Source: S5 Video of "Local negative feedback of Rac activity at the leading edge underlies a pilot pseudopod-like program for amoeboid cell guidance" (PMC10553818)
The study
The authors use patterned blue light to switch on PI3K signalling (opto-PI3K, which raises the lipid PIP3 at the plasma membrane) in human neutrophil-like HL-60 cells, and test how cells process this signal in space and time.

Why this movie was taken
Actin polymerisation is blocked with 10 μM latrunculin, to remove actin-dependent feedback. The paper used undifferentiated HL-60 cells for its latrunculin experiments. A cell is lit first locally (on its left side, according to the matching figure), then, after a brief rest, globally. Single panel, TIRF microscopy of the cell's bottom surface, showing Pak-PBD-mCherry, a biosensor that mainly recognises active Rac. The greyscale appears inverted (darker = more signal). The red dashed line is the cell outline; the blue dashed line marks the area being lit with blue light (colours as explained for a related movie). The printed clock runs from 1 to 298 s, 100 frames, about 3 s apart. Scale bar 20 μm.

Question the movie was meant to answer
How does the Rac biosensor signal on each side of the cell respond to local and then global light, and does earlier local stimulation affect the later response?

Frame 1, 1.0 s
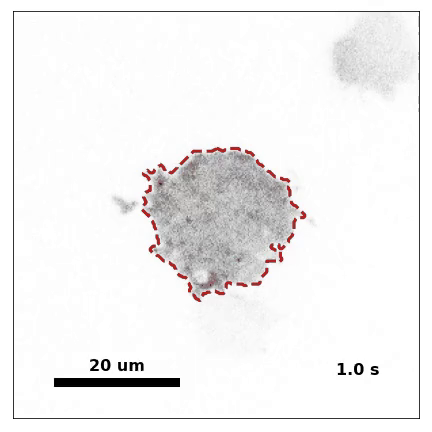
This HL-60 cell is at rest, with no illumination region marked yet, so its Rac circuit is showing its baseline. In neutrophil-like cells, PI3K makes PIP3 at the plasma membrane, and PIP3 helps recruit and activate exchange factors that load Rac with GTP. Active Rac then normally drives WAVE and Arp2/3 to build branched actin at the leading edge, and actin feeds back on Rac both positively and negatively. Latrunculin sequesters actin monomers, so protrusion and that feedback should be largely gone, leaving the steps from PIP3 to Rac exposed. Light will drive PI3K on one side first and then everywhere, asking whether Rac simply follows the input or whether the side stimulated first keeps a memory of it.

Pak-PBD is spread over the whole adherent membrane with only mild mottling and a few small puncta, and neither side dominates, so the cell has no clear Rac polarity. Part of this even signal is probably unbound cytosolic probe within the TIRF depth. The paler patches, including a small round gap near one margin, may be membrane lifted off the glass rather than low Rac. The cell has a ragged edge with short spikes and no broad lamellipodium, which fits blocked actin assembly, although one frame cannot show that protrusion has stopped.

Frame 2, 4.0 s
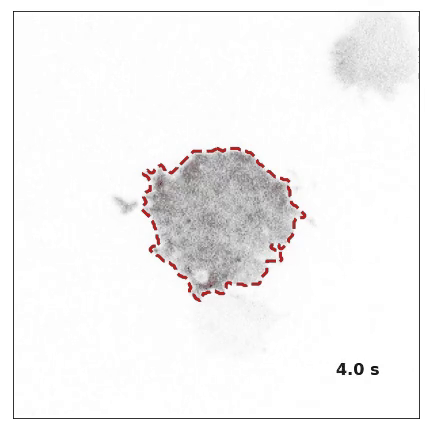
The cell is still resting: no illumination region has appeared, and over these 3 s Pak-PBD shows no sustained gain on either side, so Rac activity remains unpolarised. The faint mottling has rearranged slightly, at a scale no larger than frame-to-frame noise. In other cells, Rac GTPase-domain probes exchange on and off the membrane within seconds, so an even distribution that persists here probably reflects a steady balance of Rac activation and inactivation plus some cytosolic probe.

The small round pale gap stays in place with its sharp border, which fits a fixed structural feature, such as lifted membrane or a vacuole pressed against it, better than a passing dip in Rac activity. The cell margin and its spikes also hold still, as expected without actin assembly, though 3 s is too short to prove the block. This gives a stable baseline for both sides before the light.

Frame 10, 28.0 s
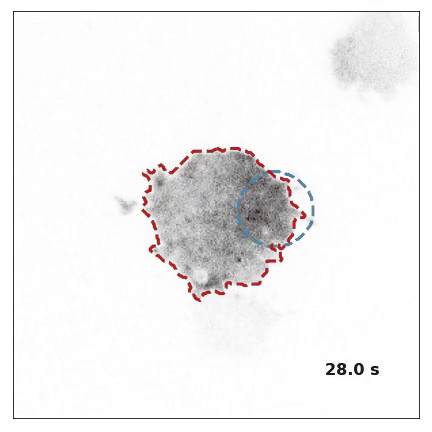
The cell now activates Rac where PI3K is switched on, so this early response does not appear to need new actin assembly. Light comes on by 16 s, here on the flank opposite the one described for the figure. Pak-PBD barely changes through 19 s, then rises clearly by 25 s and further by 28 s, to about 1.6 times its resting level. A lag of several seconds fits a relay: light recruits PI3K, PIP3 accumulates, and exchange factors load Rac, after which the probe binds.

The enrichment is strongest within the lit zone, already with a focus at its inner part, but extends past it, inward and along the neighbouring margin. Diffusion of PIP3, of active Rac or of the light-activated membrane anchor could do this, as could stray light. The far flank loses about a seventh of its signal, but nearly all of this comes by 19 s, before the main rise, while the whole-cell signal holds steady. That timing fits neither simple bleaching nor a drain of probe into the lit membrane; a small shift in basal Rac or in contact with the glass is possible.

The signal edge stays put despite this Rac rise, strengthening the case that latrunculin has uncoupled Rac from protrusion.

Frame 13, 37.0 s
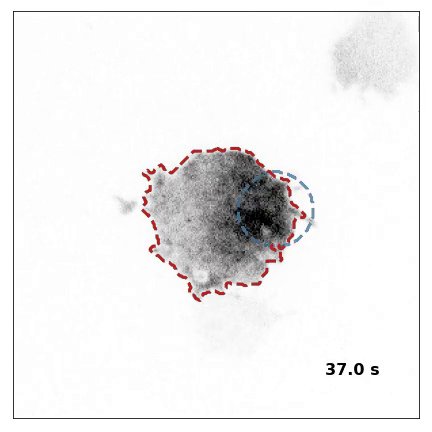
The cell keeps loading Rac on the lit side and now has a steep front-to-back Rac gradient without new actin assembly. Pak-PBD rises there in each successive frame, with no plateau or decline yet, so Rac activation still outpaces its inactivation by GAPs. Upstream, PI3K is probably still making PIP3 faster than phosphatases such as PTEN and SHIP1 remove it.

Pak-PBD is densest inside the lit zone and grades down toward mid-cell and along the adjacent margin. Membrane lipids in other cells diffuse a few micrometres in about 20 s, so PIP3 spread is a plausible cause, alongside active Rac itself. The far flank hardly changes while the lit membrane gains by about half, so this rise is not visibly drawing probe away from it. Competition for a small shared probe pool is therefore not needed to explain the gradient.

A small pale spot within the lit zone stays pale as its surroundings fill, favouring locally lifted membrane over low Rac. The signal edge still does not advance.

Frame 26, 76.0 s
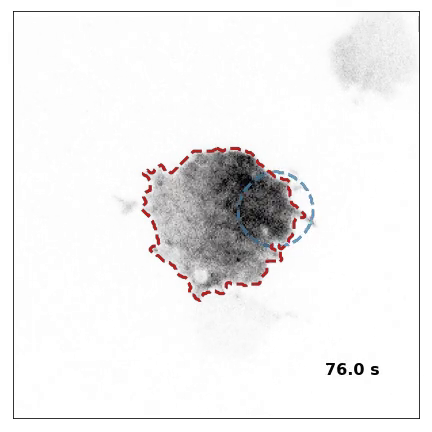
The cell's Rac response now peaks and partly reverses while the light stays on, so Rac does not simply follow the input. Pak-PBD keeps rising in and around the lit zone until about 49 to 55 s, while activation also spreads inward and along the margin, probably by diffusion of PIP3 or active Rac. It then falls. By 76 s the lit membrane is weaker than at 37 s, and membrane just outside the zone, along the adjacent upper margin, exceeds it.

The fall is not confined to the lit membrane. All strongly activated membrane, lit or not, loses about a fifth of its gain, whereas the far flank holds steady. Bleaching of the probe would have dimmed the far flank too, and a direct effect of blue light on mCherry would have stayed inside the zone. A restraint that grows wherever Rac or PIP3 is high fits better: Rac GAPs, loss of exchange factors, or PIP3 breakdown upstream. Pak-PBD alone cannot separate these. In another latrunculin-treated cell from this study, recorded with both reporters, Rac signal declined under steady local light while the PIP3 reporter stayed roughly level, which favours a step below PIP3.

The signal edge remains still, so this decline probably does not need new actin assembly. The far flank stays low, keeping the cell polarised.

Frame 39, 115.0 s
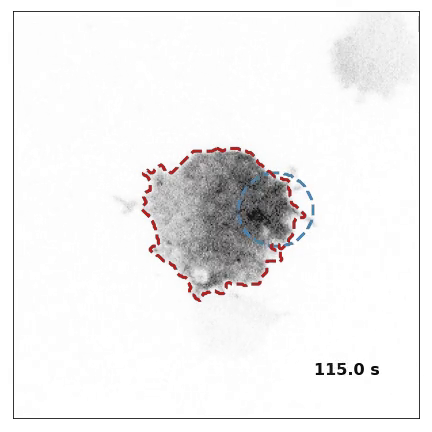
The cell keeps adapting under continued light: its Rac response declines further but settles above the far flank rather than vanishing. The margin next to the lit zone, which held some of the strongest Pak-PBD at 76 s, loses about half its gain by 103 s and drops below the lit membrane, which weakens more slowly. Decay beyond the zone makes a purely local blue-light effect on mCherry less likely. It suggests that inhibition reaches neighbouring membrane, or that PIP3 or Rac activation there was transient. An unlit neighbour fades slightly, but this cell's own far flank does not, so bleaching contributes little.

Rac signalling persists most strongly in a small patch at the inner part of the lit zone, the same place where the response has been strongest since its first rise, and this patch stands out more as its surroundings decay. It was no stronger than the rest of this flank at rest, which favours a spot of efficient Rac activation over membrane simply pressed closer to the glass. The polarity remains but is shallower, still without protrusion.

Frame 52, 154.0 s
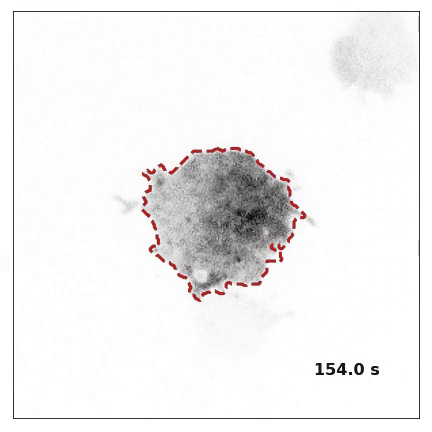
The cell now loses its local PI3K input but has not yet lost its Rac polarity. Under continued light from 115 to 142 s, the lit flank fluctuates and weakens by less than a tenth, so adaptation there has slowed to a near-plateau, with Rac activation and inactivation nearly balanced. Mid-cell instead loses about a quarter of its signal, so the activated zone draws back toward its source. The illumination mark disappears between 142 and 145 s, probably the start of the rest, yet through 154 s the formerly lit side still far exceeds the opposite flank, with no drop or undershoot. Mid-cell even regains a little after the light goes off, which could be noise or slow spread of PIP3 or active Rac.

This persistence is not yet evidence of memory. Light-recruited PI3K and PIP3 may take tens of seconds to reverse, and active Rac can outlast its input. Any lingering inhibitor would be masked while activation remains.

The strong inner patch and the small pale spot beside it both stay in place. The signal edge still does not advance, so this residual polarity probably needs no new actin assembly.

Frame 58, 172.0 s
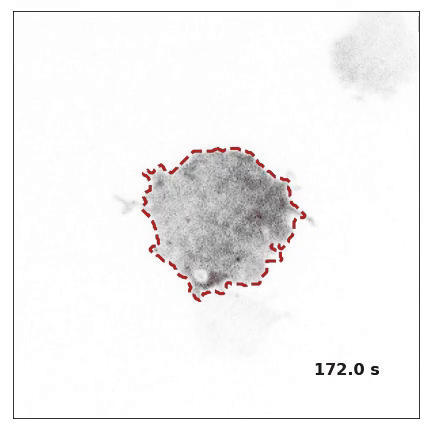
The cell now begins to shut down its light-driven Rac activity, so the polarity depended on continued PI3K input. Pak-PBD on the formerly lit side holds through about 160 s, then falls in each frame from 163 s. By 172 s it has lost about two-fifths of its excess over the far flank and is still clearly enriched. A lag of roughly 20 s after the light goes off, followed by a steady decline, fits a chain running down in sequence: PI3K leaves the membrane, phosphatases clear PIP3, and GAPs then outpace exchange factors on Rac. Bleaching would not readily select this side, and the far flank changes little.

The strong inner patch fades with its surroundings, which favours sustained Rac activation there over fixed close contact with the glass. A patch beside the round gap holds its signal, as it did through the local light, so it may be structural or simply out of reach of that stimulus.

The stimulated side remains well above the far flank, so any lingering inhibitor stays hidden. The signal edge stays still, so this shutdown probably needs no actin remodelling.

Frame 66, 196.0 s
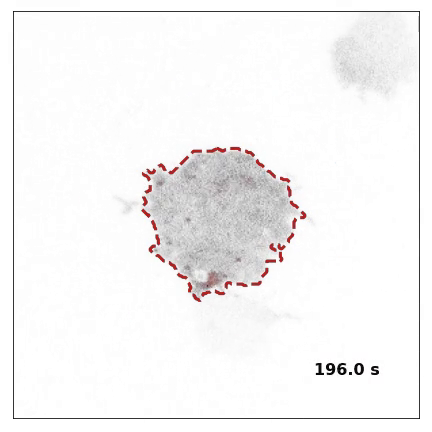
The cell now finishes switching off its light-driven Rac activity and returns to a nearly unpolarised state. Pak-PBD on the formerly lit side falls smoothly, its excess over the far flank halving about every 7 s; it is still enriched at 175 s, mostly gone by 187 s and almost nil by 196 s. As PIP3 is probably cleared, GAPs can outpace the remaining exchange-factor activity, and Rac can reset without new actin assembly.

The far flank does not brighten as the lit side releases its probe, again arguing against a limiting shared pool. The patch beside the round gap persists.

Both flanks settle together, about a quarter below their level before any light, whereas the unlit neighbour has dimmed by about 15%. Bleaching could account for much of this. A small cell-wide undershoot in Rac is also possible, and other latrunculin-treated cells in this system are reported to undershoot after a pulse (PMC12874148). The formerly lit side does not dip below the far flank, so any local inhibitor is too weak to show at rest, or acts only when Rac is driven again. With both sides nearly level, global light would be a fair test of memory.

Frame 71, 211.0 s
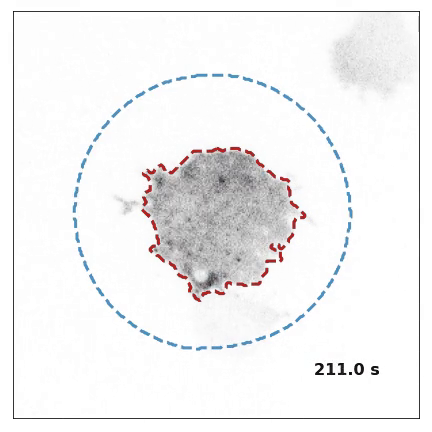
The cell now reactivates Rac over most of its adherent membrane, as PI3K is switched on everywhere. Global light is on by 199 s, yet Pak-PBD barely changes through 205 s, rises in a few spots at 208 s and broadly by 211 s. This lag of about 10 s resembles the first response, so the relay from PI3K through PIP3 to Rac seems to restart at about its former speed.

The response is already uneven. The far flank, not lit before, and the upper membrane gain clearly, whereas the formerly lit flank gains less, especially toward its lower margin. Equal input giving a weaker response there would fit a lingering local inhibitor, such as a Rac GAP, or depleted exchange factors. However, this contrast rests mainly on one frame, and looser contact could contribute.

The patch beside the round gap and a compact spot in the upper membrane also intensify, so both respond once light reaches them. The unlit neighbour does not brighten, and the signal edge stays still.

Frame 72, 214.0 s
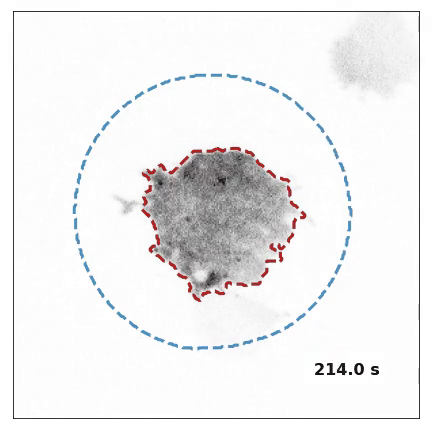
The cell now drives Rac much harder over its previously unlit membrane than over the flank stimulated earlier, so its polarity is reversing under uniform light. Between 211 and 214 s Pak-PBD climbs steeply across the far flank, mid-cell and upper membrane, while the formerly lit flank gains less and its lower margin hardly changes. A second frame with the same pattern makes the unevenness noted at 211 s more convincing.

Both sides were nearly level before this light, so the difference lies in responsiveness, not baseline. The weak flank gave the strongest signal during local light, so poor contact is a less likely cause unless adhesion has since loosened. A lingering local inhibitor, probably acting only when Rac is driven, fits best. Reduced PI3K recruitment or faster PIP3 breakdown there could look the same, since Pak-PBD reports only the Rac end.

The margin does not advance, so this memory probably does not need new actin assembly.

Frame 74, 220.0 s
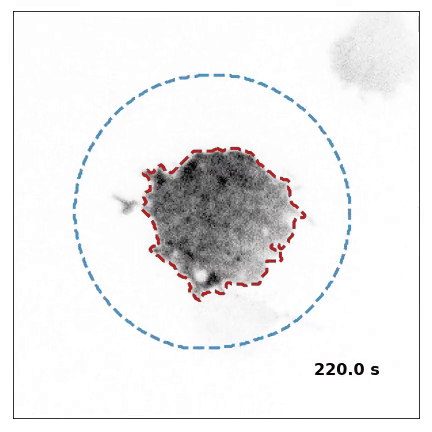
The cell is still building its reversed Rac polarity under uniform light. From 214 to 220 s, Pak-PBD climbs in each frame across the far flank, mid-cell and upper membrane, with no plateau yet. The formerly lit flank gains only a little, least near its lower margin. It responds, but weakly, so the earlier stimulation seems to have reduced Rac's gain there rather than blocked activation.

About 75 s have passed since the local light went off, and the Rac signal itself faded within roughly 40 s, so whatever restrains this flank probably outlasts active Rac. A freely diffusing cytosolic inhibitor should even out across the cell within seconds, which favours one held at the membrane, or a slowly reversing local change such as lost exchange-factor activity. The response steps up sharply near the inner edge of the former light zone: within about 3 μm it goes from roughly twofold over rest to nearly threefold. Membrane just outside that edge had carried as much Rac as the membrane inside it, so the restraint follows where the light fell more closely than where Rac was high. A short-range effect of PI3K or PIP3, or fatigue of the light-driven recruitment itself, could do this.

The signal edge still does not advance, and the unlit neighbour does not brighten.

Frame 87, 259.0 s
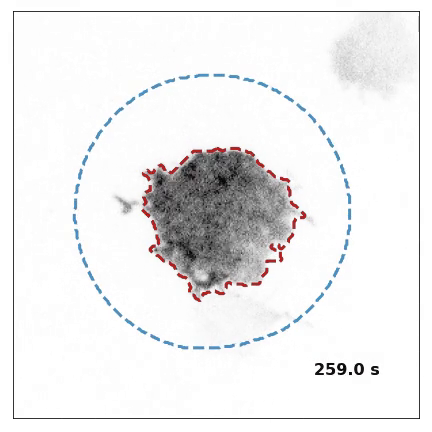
The cell now reaches its peak Rac response to global light and settles into a slightly weaker, still reversed polarity. Pak-PBD climbs until about 223 to 232 s, roughly 30 s after the light came on and much like the first response. The far flank peaks at about three times its level before this light, the formerly lit flank at just under twice. Mid-cell then eases modestly by 247 to 259 s, while the far flank and upper membrane remain strong. This fits Rac inactivation beginning to catch up with activation in the newly driven membrane, although bleaching could account for some of so small a decline.

The formerly lit flank reaches its own plateau at about the same time and then stays flat, still well below the far flank 60 s into uniform light. The memory there is therefore a lower ceiling and not just a delayed start. The slight narrowing of the gap comes from the decline elsewhere, not from recovery on this flank. The adjacent upper margin, which lay outside the light but had been as strongly active, responds much more nearly like naive membrane. The signal edge still does not advance, so this reversed polarity is probably held without new actin assembly.

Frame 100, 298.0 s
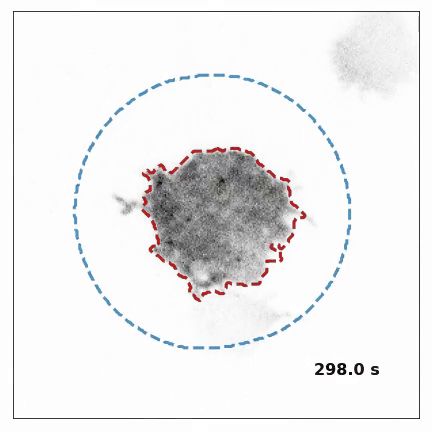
The cell now adapts to global light and loses most of its reversed polarity. From 259 to 286 s, Pak-PBD falls across the far flank, mid-cell and upper membrane; the far flank then levels off while the other two keep drifting down. The formerly lit flank does not share this decline: it holds nearly steady until about 280 s, and its upper part then strengthens until it matches mid-cell. Bleaching probably adds to the fall, since the unlit neighbour also fades a little, but it would not readily level the two sides.

Newly driven membrane thus seems to repeat the first response, a rise followed by partial decline under constant light, though more slowly. Probably inhibition builds up there while older inhibition relaxes on the other flank, so uniform input gradually overwrites the memory. Lateral spread of PIP3 or active Rac could also help.

The lower margin of the formerly lit flank is still weakest, about 150 s after local light ended, but it was already the palest membrane before any light, so looser contact there is likely and it is poor evidence of memory. The signal edge never advanced, so neither adaptation nor memory appears to need new actin assembly, in this one cell.

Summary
This cell's Rac circuit turns a sustained PI3K signal into a transient response and then responds less where it was recently driven. PIP3 probably recruits exchange factors that load Rac, while GAPs switch it off. Pak-PBD is nearly even at 1 s. Local light, on by 16 s, produces a steep Rac gradient by 37 s, peaking at about 49–55 s. All strongly activated membrane then loses a similar share of its gain, and the lit flank settles to a near-plateau well above the far flank. The light goes off at 142–145 s; the polarity holds for about 20 s and then decays smoothly from 163 s, mostly gone by 187 s. Global light, on by 199 s, drives the previously unlit membrane more strongly (211–232 s), reversing the polarity, which largely flattens by 298 s. The drawn outline is identical throughout, so it cannot show that the margin held still; the unchanged spikes and signal edge support little net protrusion, as expected with latrunculin. A slow local inhibitor that does not need new actin is a simple model, but its identity is unseen. Modelling of such cells likewise needed an inhibitor far longer-lived than active Rac, with a fitted half-life of about 170 s (PMC12874148).

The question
The movie answers this clearly for the overall pattern and partly for the cause. Under local light, the lit flank gains Rac signal (28–37 s), then partly adapts (76–115 s), while the far flank stays low. With both sides nearly level by 187–196 s, global light raises the far flank about threefold but the formerly lit flank just under twofold, so earlier stimulation apparently reduces later responsiveness. That flank stays at this lower ceiling for about a minute; its upper part matches mid-cell only by 298 s, mainly because the rest of the cell declines. Its lower margin is weak evidence: it lies largely outside the lit zone, was palest before any light and may touch the glass poorly. There is one cell and no unstimulated control, and PIP3 was not measured here. In another latrunculin-treated cell recorded with both reporters, Rac declined under steady light while the PIP3 reporter stayed roughly level, which favours adaptation below PIP3.

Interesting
1. The weak response to global light follows the former light zone more closely than earlier Rac activity. Just inside and just outside its inner edge, Rac peaked equally under local light, yet the later response is about twofold inside and nearly threefold outside (220–232 s). The inhibitor may be made by PI3K or PIP3 at short range, or the optogenetic recruitment may tire. Moderate confidence for the pattern, low for the cause; image PI3K recruitment and PIP3 during the second pulse.

2. A compact spot in the upper membrane appears at about 202–208 s, is strong at 214 s and is still visible at 298 s, but not at 1 s. The patch beside the round gap also intensifies with global light but fades back by 298 s. These could be clusters of Rac regulators or membrane close to the glass. Low to moderate confidence; add a neutral membrane marker and repeat the pulses to see whether the same sites return.

3. Rac signal holds for about 20 s after the light ends, then decays over about 25 s. This could be simple delay in the relay, or a threshold in Rac activation. Low confidence, because frames are 3 s apart and noisy; step the light down gradually while measuring PIP3, and look for a sharp Rac drop against smoothly falling PIP3.

